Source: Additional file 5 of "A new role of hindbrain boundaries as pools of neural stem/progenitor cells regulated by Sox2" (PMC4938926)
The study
The embryonic hindbrain is divided into repeated segments (rhombomeres) separated by boundaries. The authors study the cells of these boundaries in chick embryos, using marker staining, live imaging, culture and changes in Sox2 activity.

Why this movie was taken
To follow individual boundary cells over time. Hindbrains from stage 18 embryos were isolated, opened at the roof plate and kept alive as explants; no genetic manipulation is described for this experiment. A few boundary cells were injected with CM-DiI, a fluorescent membrane dye that stays with labelled cells and their descendants (apparently yellow). Hoechst marks nuclei (apparently blue). Single confocal view. In the first frame, red dotted lines enclose the boundary, with a rhombomere labelled on each side, and two white arrows mark cells the authors point out; these annotations are absent from the last frame. The paper gives 2–8 h of imaging, with images every 30 s or every 250 s depending on the set-up; which applies here is not stated. No clock or scale bar is visible in the first or last frame.

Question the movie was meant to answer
What do the labelled boundary cells do over time, and does their position relative to the boundary and rhombomeres change?

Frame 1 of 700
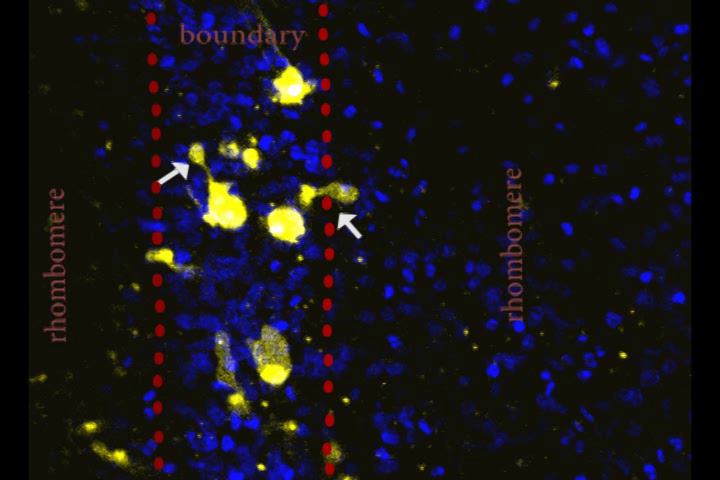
The hindbrain boundary is a narrow strip of neuroepithelium between two rhombomeres, and a few of its cells now carry CM-DiI in their membranes, so they and their descendants can be followed among Hoechst-marked neighbours. In other work, boundary cells are distinguished by their own gene expression and matrix, often divide more slowly than rhombomere cells, and signal to adjacent tissue, while Eph–ephrin repulsion and actomyosin tension limit mixing between rhombomeres. Whether boundary cells stay put or supply cells to the rhombomeres is what tracking can test.

At the start, most strongly labelled cells lie within the boundary, where nuclei are more crowded than in the rhombomere whose nuclei are clearly visible, although one optical plane cannot establish true density. Several cells are rounded; others are elongated or bear processes. One arrowed profile, still inside the boundary, is a small swelling joined by a thin stalk to a large labelled cell. The other already straddles the border, its brighter lobe inside and its fainter lobe in the rhombomere. Each could be a migrating cell stretching, a process with a swollen tip, or two touching cells; a still image cannot decide. Small labelled profiles outside the boundary may be earlier emigrants, stray dye or debris, so their origin remains unknown.

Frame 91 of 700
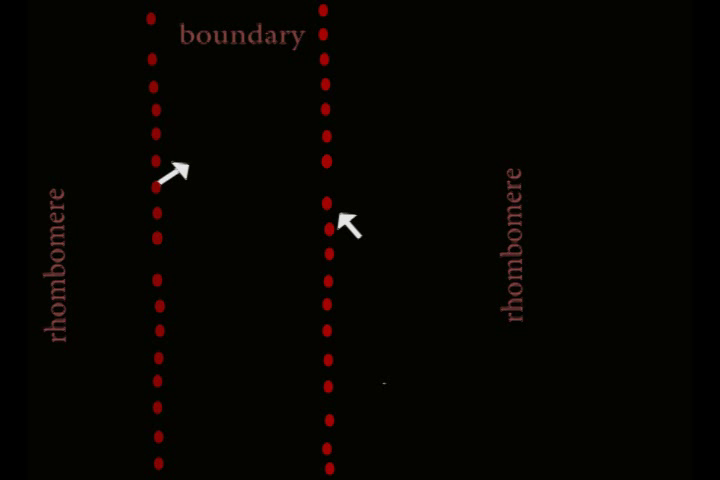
The boundary cells cannot be followed here, because no tissue signal remains in the current frame and the interval offers no evidence that they moved, divided or died. CM-DiI and Hoechst have vanished together, from boundary and rhombomeres alike. Death or emigration would not empty every cell at once, and bleaching would be unlikely to remove two unrelated dyes so completely. A gap in the recording or in its editing is the probable explanation. Before the gap, the arrowed cells kept the same stalks, swellings and positions, probably because a still image was being held, so this is not evidence that they are immobile.

The drawn border persists without any tissue beneath it, so it is a fixed reference that will not follow the explant if it drifts or deforms. A real exit from the boundary should therefore show as a labelled cell changing position relative to its Hoechst-marked neighbours, not just crossing the line.

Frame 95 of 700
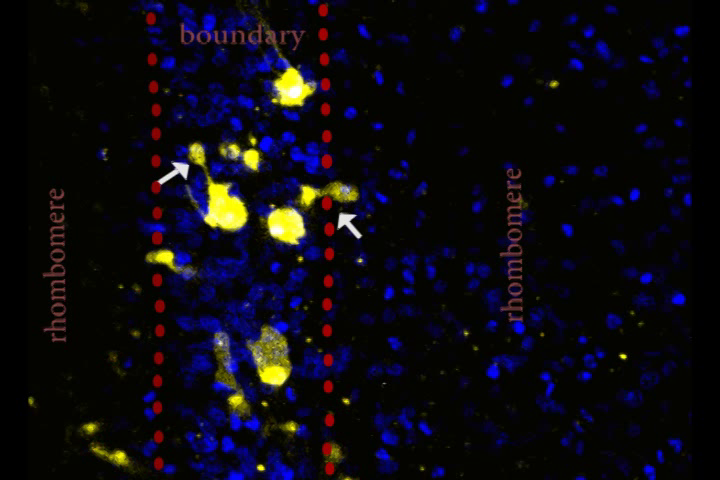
The boundary cells are back in view with both dyes restored, and their arrangement matches the opening description, so the blank was a break in the recording or its editing, not loss of cells or label. The movie shows no migration, division or death so far.

The cell straddling the border still has its bright lobe in the boundary and its fainter lobe in the rhombomere, joined by a narrow neck. A Hoechst-positive patch overlaps the outer lobe, which favours a nucleated cell body over a swollen process tip, although an unlabelled neighbour's nucleus in the same optical plane could look the same. If the nucleus is its own, this could be a cell moving its body across the border, or one of two touching cells. The stalked swelling remains inside the boundary, attached to its large partner, which also bears a second fine process. Another labelled profile spans the opposite border, so contact with the rhombomere may not be confined to one side.

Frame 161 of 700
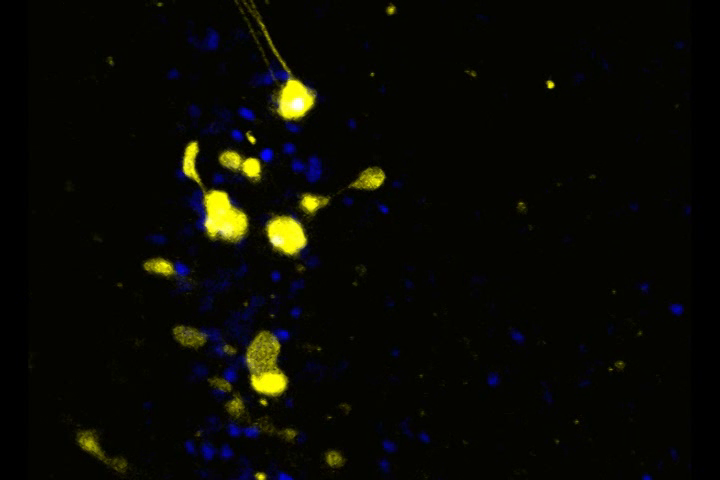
Labelled cells are now moving while most of their neighbours hold position. The arrowed border-straddling cell has sent its outer lobe further into the rhombomere, past where the border was drawn. Its inner lobe stays behind, so the neck between them is drawn out into a thin thread. Nearby nuclei share a small common drift, but the lobe moves against it, so its advance is real. This could be a cell body pulling away on a trailing process or two daughters separating; no mitosis has been seen. The Hoechst patch I took as support for a cell body stayed put as the lobe moved on, so it was probably a neighbour's nucleus.

The stalked swelling elongates but remains inside the boundary. Below it, a faint elongated cell rounds up and moves toward the opposite rhombomere, mostly early in the interval, without crossing. Hoechst fades across both compartments while CM-DiI persists, suggesting bleaching or focal drift, not nuclear loss.

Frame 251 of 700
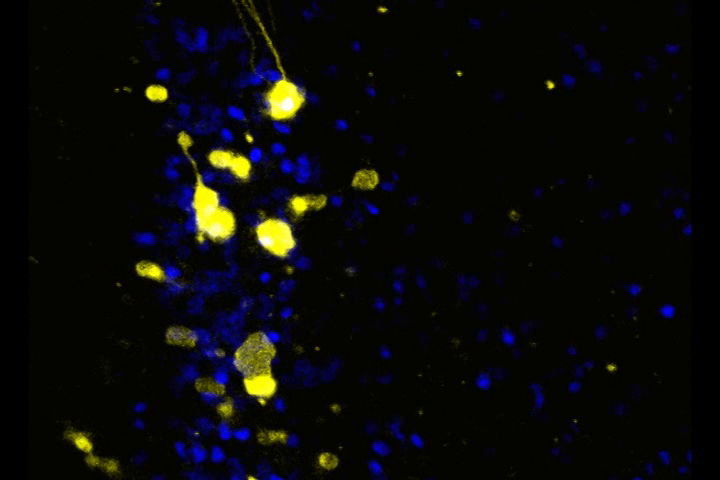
Two labelled boundary profiles have come free of their partners, so the boundary is releasing cell-like bodies rather than only extending processes. On the stalked cell, the swelling first thins into a long beaded thread while its contents gather at the tip, which rounds up. The thread then loses contact with that body and shortens toward the large cell, ending in a small bulb, as expected of a tether recoiling after rupture. The freed body drifts on to the outer edge of the crowded nuclei, toward the rhombomere opposite the first emigrant.

That first lobe has also rounded and lost its visible thread, while advancing only slightly relative to nearby nuclei. This resembles a cell body translocating through its leading process and then detaching, or sisters severing a late bridge; a shed fragment is also possible, since neither body shows a clear nucleus of its own. Hoechst has recovered, so the earlier dimming was probably focus or acquisition, not bleaching.

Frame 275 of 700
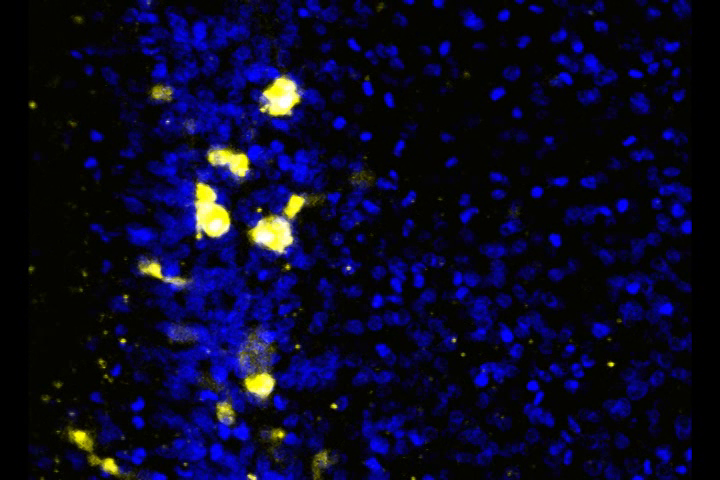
The boundary cells mostly hold position while the optical plane moves through the neuroepithelium, so this interval shows how they are arranged in depth rather than new migration. Hoechst nuclei appear throughout the rhombomere as the freed bodies, the recoiled thread and the long fine processes fade gradually in place. Retraction would shorten a process toward its cell, and death would fragment it; neither is visible. The large labelled cells persist in both planes, so they are thicker, whereas the freed bodies and processes probably lie mainly in the nucleus-poor layer. That layer could be the marginal zone, but the plane's orientation is unknown.

The labelled cell at the opposite border now shows a clearer process reaching back toward the crowded boundary nuclei, so it may still be anchored there at this depth. Because threads can vanish by focus alone, my earlier reading that the first lobe had detached is less secure; its displacement against neighbouring nuclei still stands.

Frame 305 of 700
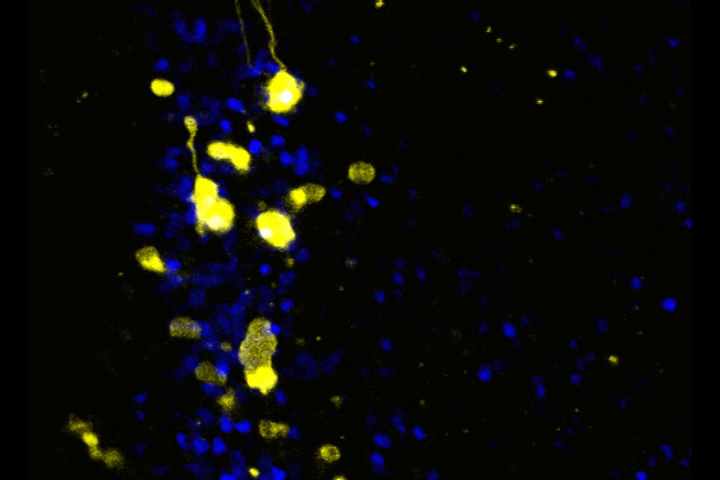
The boundary cells show no new migration over this interval: the optical plane returns to the nucleus-poor layer, and the same bodies and processes reappear in place. Most change comes early, partly reverses, then resumes, with rhombomere nuclei fading as the processes brighten. Regrowth would not repeat in step with the nuclei, so this supports my focal-shift reading. All labelled bodies share a slight drift.

The recoiled thread still ends in its bulb, with a clear gap to the freed body, and no bridge appears at either depth. The rounded body in the rhombomere also lacks a visible thread in either plane, so its detachment looks more secure, though an obliquely running or very thin link could be missed. The cell at the opposite border shows its inward process only when nuclei are abundant, so that process probably reaches into the nuclear layer. The upper large cell has a thick process and at least one finer one beside it, both in the nucleus-poor layer and running largely along the boundary; they could be neurites, but no neuronal marker tests this.

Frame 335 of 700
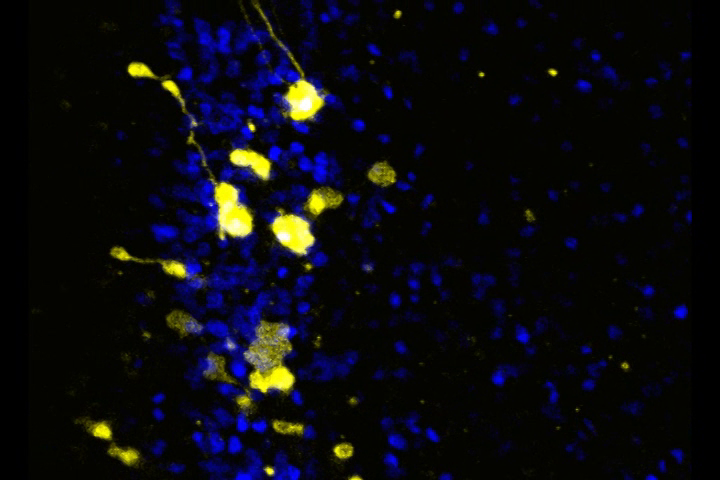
The body freed from the stalked boundary cell now crosses into the opposite rhombomere. It moves outward by four to five nuclear diameters against the shared tissue drift, mostly around the middle of the interval, and passes from just inside the border to wholly outside it once drift is allowed for. It trails a thin tail that comes to lie against the thread's bulb.

The stalked cell's thread meanwhile roughly doubles in length, mostly gradually. My reading of a simple recoil after rupture was therefore too firm, because the stump has grown again. Its matching direction of travel favours some coupling to the body, but both could also be following the same path.

A second profile protrudes on that side. The border cell keeps its inner body in place, while its outer lobe narrows and moves outward until a small swelling is joined by a thin neck. This repeats the sequence of the first emigrant, so it may be a general behaviour: a swelling, perhaps a cell body, moving along a process, or a growth-cone-like tip exploring.

More Hoechst nuclei appear, probably from a focal shift, which could not cause this outward displacement. The emigrant in the first rhombomere only drifts with its neighbours.

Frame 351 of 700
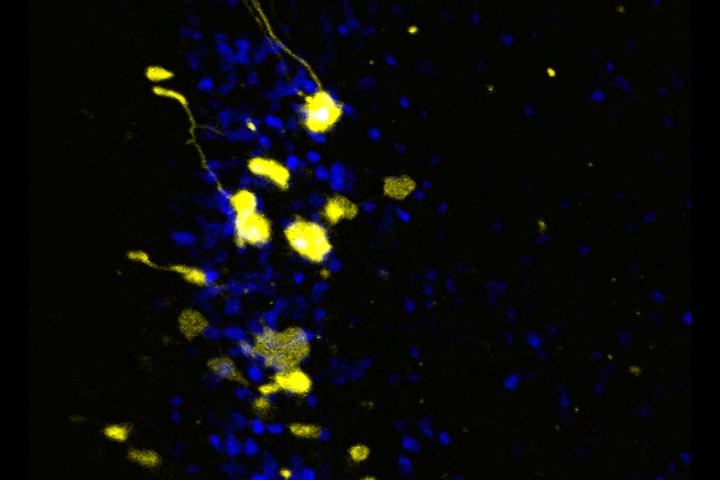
The stalked boundary cell is extending its thread as a process in its own right. Measured against the shared tissue drift, the bulb stretches into a slender, curved tip that advances outward until it lies alongside the freed body. That body keeps pace with its neighbours, and its tail separates from the thread and then shortens until the body is compact. Because the thread lengthens after contact is lost, it cannot be a tether pulled by that body, so the coupling I favoured last time now looks unlikely. A neurite-like process or the leading process of a migrating cell is more probable, driven perhaps by actin and microtubule growth at the tip.

A faint side branch also emerges from the thread's kink and lengthens back toward the boundary, although slight Hoechst dimming means focus could be revealing part of it. The lower border cell's outer swelling flattens without advancing, and the first emigrant merely drifts with nearby nuclei.

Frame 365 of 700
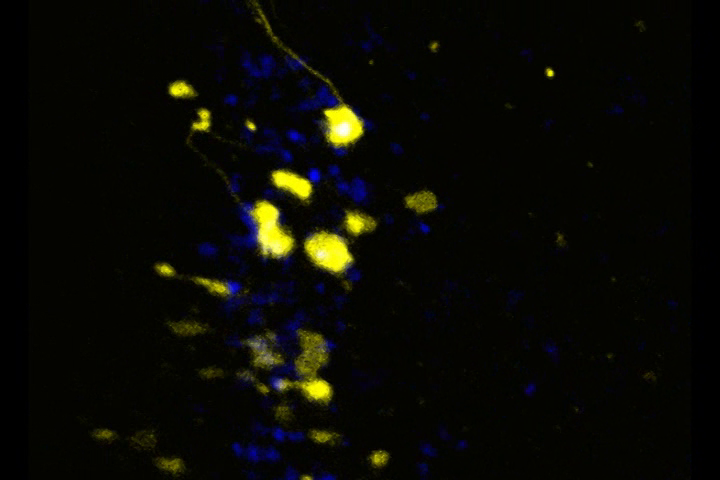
A faint boundary cell near the lower border now heads into the opposite rhombomere. It had rounded up at the edge of the crowded nuclei; late in the interval it stretches outward and its centre passes where the border was drawn, against the tissue drift. A fainter profile below it also stretches outward and parts from a Hoechst-positive patch. Nuclei fade at the same time, so depth may alter their outlines, but focus alone would not carry a body outward. Translocation along a process is probable.

The stalked boundary cell does the reverse and pulls back its exploring tip. The slender tip withdraws from the freed body and shortens into a compact, bent swelling near the branch point, much as a growth cone collapses, probably through actomyosin contraction and loss of microtubule support. The kink shifts outward and sharpens, and the side branch persists back toward the boundary, so the process is reshaping rather than withdrawing into its cell.

The freed body moves with the tissue, showing again that the two are uncoupled. The lower border cell's outer swelling rounds up on a thinner neck without advancing. The broad faint profile below resolves into two patches, more likely overlapping cells at a new depth than a division. The first emigrant only drifts.

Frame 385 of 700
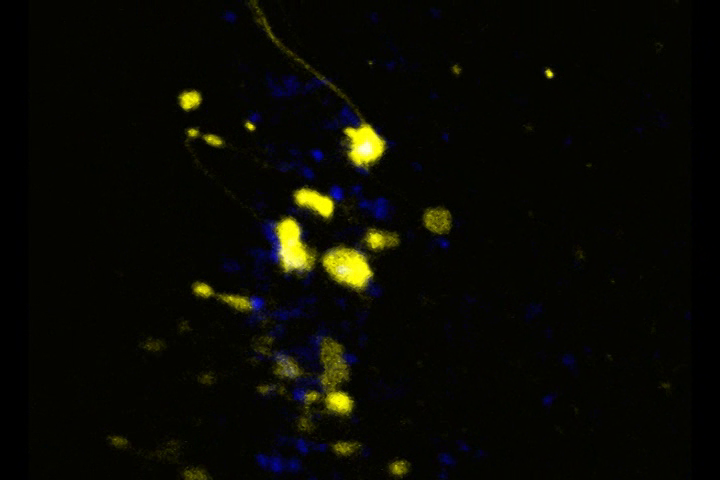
The faint cell that had just crossed the lower border now travels deep into the opposite rhombomere, the largest displacement so far. Within a few successive images it advances as a streak and then rounds up, ending about seven to eight nuclear diameters beyond the border, against the tissue drift. Such a quick run followed by rounding suggests a body translocating along a process or springing along a tether under tension; no nucleus of its own is clear. A fainter profile below it also lies farther from the crowded nuclei, partly because the tissue moves away beneath it.

The stalked boundary cell folds its process into a hairpin. The kink stays nearly fixed as tissue moves away, and the tip swelling quickly turns from pointing outward to lying along the branch that runs back toward the boundary, then resolves into beads. The collapsed tip has probably been redirected along that branch; beading could reflect membrane or cytoplasm redistributing, or early degeneration, although the shaft survives.

The freed body rounds up and lags the tissue less than the kink does. The lower border cell draws its outer swelling back toward its inner body, shortening the neck, so its protrusion is reversible. The first emigrant becomes rounder without clear further advance.

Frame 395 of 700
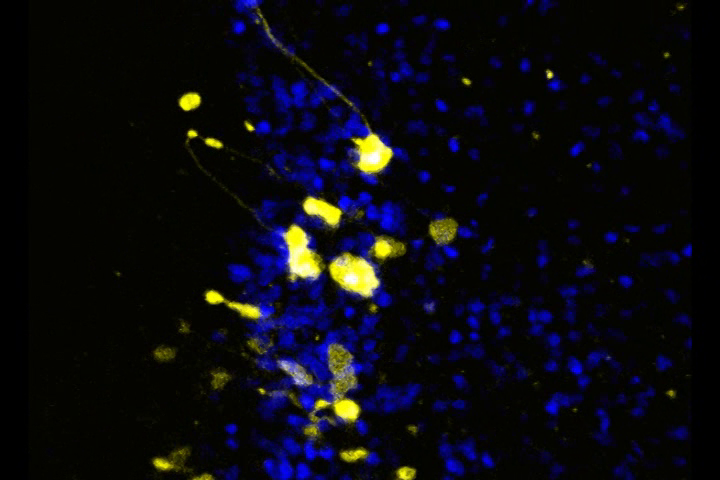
The stalked boundary cell keeps its hairpin process while the tissue slides beneath it. The large cells, most nuclei and the first emigrant drift together, yet the kink, the freed body and a labelled speck beside them stay almost fixed, so the shaft lengthens as its cell moves away. The speck has hardly shifted sideways through all the earlier drift. Three unlinked structures lagging alike suggests that they lie in a layer, or are attached to a surface, that does not follow the drift. The latest kink and freed-body shifts could therefore be passive stretching rather than active outward movement.

The shaft reappears unbroken and the returning limb can be traced toward the boundary nuclei as Hoechst recovers abruptly late on. This makes degeneration less likely and points again to a focus or acquisition change.

The lower border cell's swelling drifts slightly closer to its inner body. The faint cell that ran into the opposite rhombomere stays well outside the border and is no longer advancing; it now moves back with the tissue and very slightly faster, so its run has ended.

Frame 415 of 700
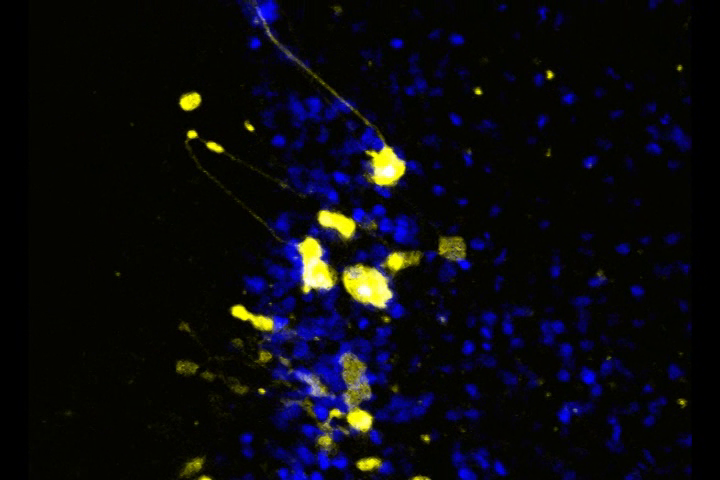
The lower border cell pulls its outer swelling back toward the boundary, so its excursion into the rhombomere looks increasingly like reversible probing. Its inner body follows the tissue drift while the swelling moves about twice as far in that direction, steadily shortening and thickening the neck. Actomyosin contraction or membrane tension could drive this. The faint cell that ran out below it also gains slightly on the tissue toward the boundary, while remaining well outside. Fine beaded strands now appear between it, its fainter companion and the boundary nuclei. A retracting tether could therefore draw it back, although focus may be what reveals the strands and local tissue deformation could contribute.

The stalked cell's process is stretched again: its cell drifts away while the hairpin bend, freed body and nearby speck stay almost fixed. The unbroken shaft lengthens, so anchorage with passive elongation explains it better than tip-driven growth. The returning limb can be followed farther toward the boundary nuclei, through extension or a small focal change.

The first emigrant becomes squarer and lags slightly behind neighbouring nuclei, without further advance.

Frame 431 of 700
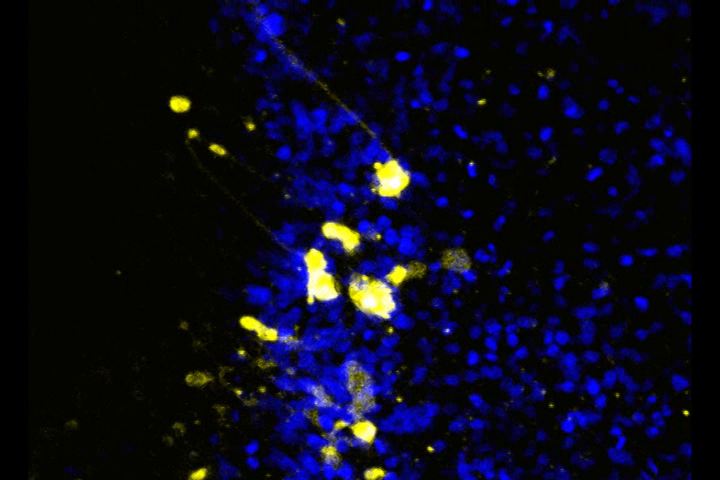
The freed body shifts slightly farther into the opposite rhombomere, by about one nuclear diameter and mostly late in the interval, while the large cells and nuclei drift the other way and the hairpin bend and nearby speck stay almost fixed. Passive sliding against a stationary layer does not by itself explain separation from those two landmarks, so I favour a small active movement. It is tentative, because the body flattens while focus changes, and a motile fragment or local flow remains possible.

The stalked cell keeps drifting away from its fixed bend, so its process is probably still being stretched passively. The lower border cell now moves largely with the tissue, its earlier retraction slowed to slight shortening. The faint emigrant below continues to ease back toward the boundary relative to nuclei.

The first emigrant keeps its place among neighbouring nuclei, neither returning nor advancing. It fades together with the fine processes as more rhombomere nuclei appear, which suggests a focal shift rather than death or withdrawal.

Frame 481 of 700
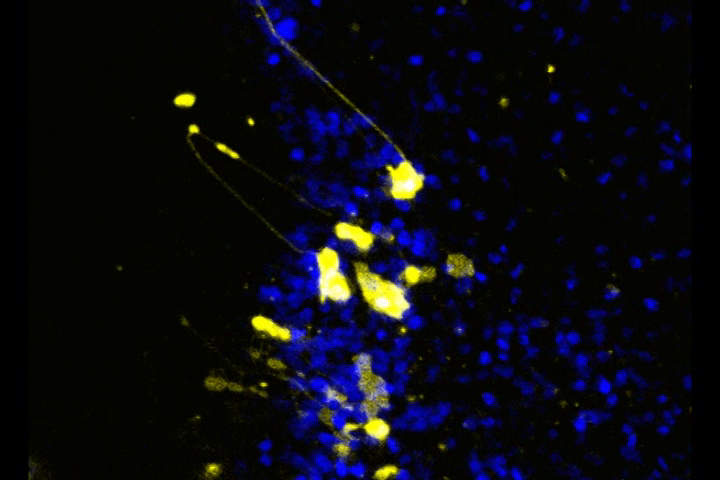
The boundary cells mostly ride with the tissue over this interval, with no new departure or division. The stalked cell moves away from its nearly fixed hairpin bend, so its unbroken shaft is probably still being stretched by anchorage. The bead on the returning limb elongates and shifts back toward the boundary almost as far as the tissue. The limb may be paid out or pulled along with that side, or carry membrane along its length. It can now be traced close to the short elongated boundary cell, but contact is unproven.

The freed body no longer heads outward; it edges back toward the boundary, more slowly than the tissue, so the directed migration I favoured was at most brief. The first emigrant also lags nearby nuclei, which narrows its gap from the boundary and could reflect slight return or depth-dependent sliding.

The lower border cell keeps pace with the tissue. Fine processes fade, then reappear abruptly as nuclei thin out, and the large cell's tapered end sharpens with them, which suggests refocusing rather than growth.

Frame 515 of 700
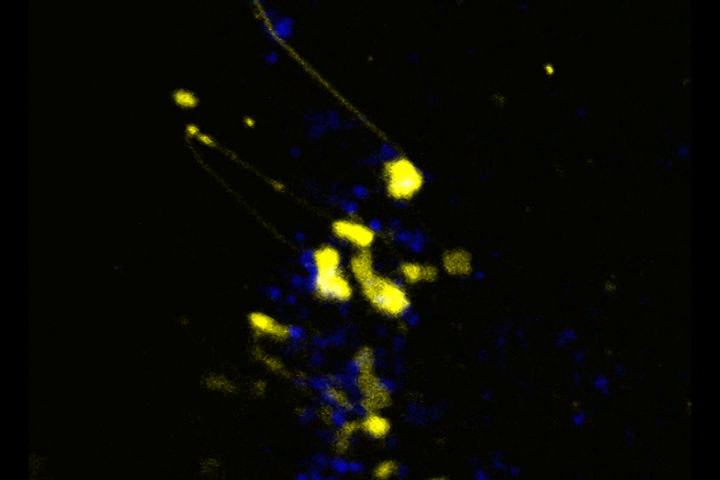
The stalked boundary cell redistributes material along its hairpin process while the boundary cells themselves scarcely move. The single elongated bead on the returning limb lengthens in place at first, then between two successive images is replaced by two: one close to the bend, the other farther down the limb toward the boundary. The lower bead moves a little farther in the next image, then pauses. Membrane or cytoplasm splitting and sliding both ways along an intact process would explain this, and it weakens my idea that the bead was simply pulled along with the tissue.

Tissue drift has nearly stopped, and so has lengthening of the shaft, which supports passive stretching earlier. The freed body, lower border cell and first emigrant make no independent advance.

Late on, the large cell's tapered end lengthens until it seems to reach the short boundary cell across a gap that was open earlier in the interval. This may be growth of a process, but nuclei and fine processes blur as it happens, so extension and contact still need a sharper view.

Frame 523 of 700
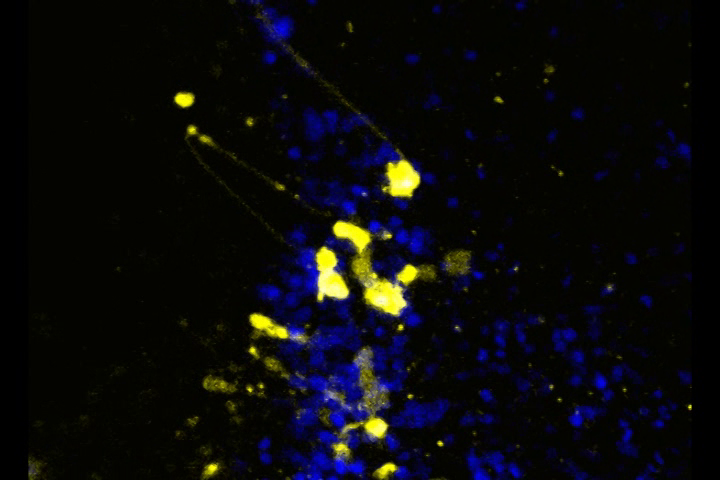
The boundary cells hold their positions while the view of them sharpens abruptly. Nuclei appear across the boundary and the first emigrant's rhombomere in one step, so this is probably a focal or acquisition change rather than nuclear gain or division.

The sharper view helps with anatomy. The short boundary cell curves to a point where it meets the large cell's paler tapered end. That gap was clearly open in earlier views showing comparable nuclear detail, so the extension is probably real and contact more likely, although overlap in depth remains possible. The stalked cell shows a waist and a short spur that have come into view repeatedly before, so they are lasting features of its deeper part and not new protrusions.

The two beads on the hairpin's returning limb keep their places, which supports real redistribution earlier. The first emigrant stays put and pale, with no clear nucleus of its own, so its identity as a whole cell is still unproven. Fine labelled specks among the rhombomere nuclei could be membrane fragments or dye debris and are not evidence of new emigrants.

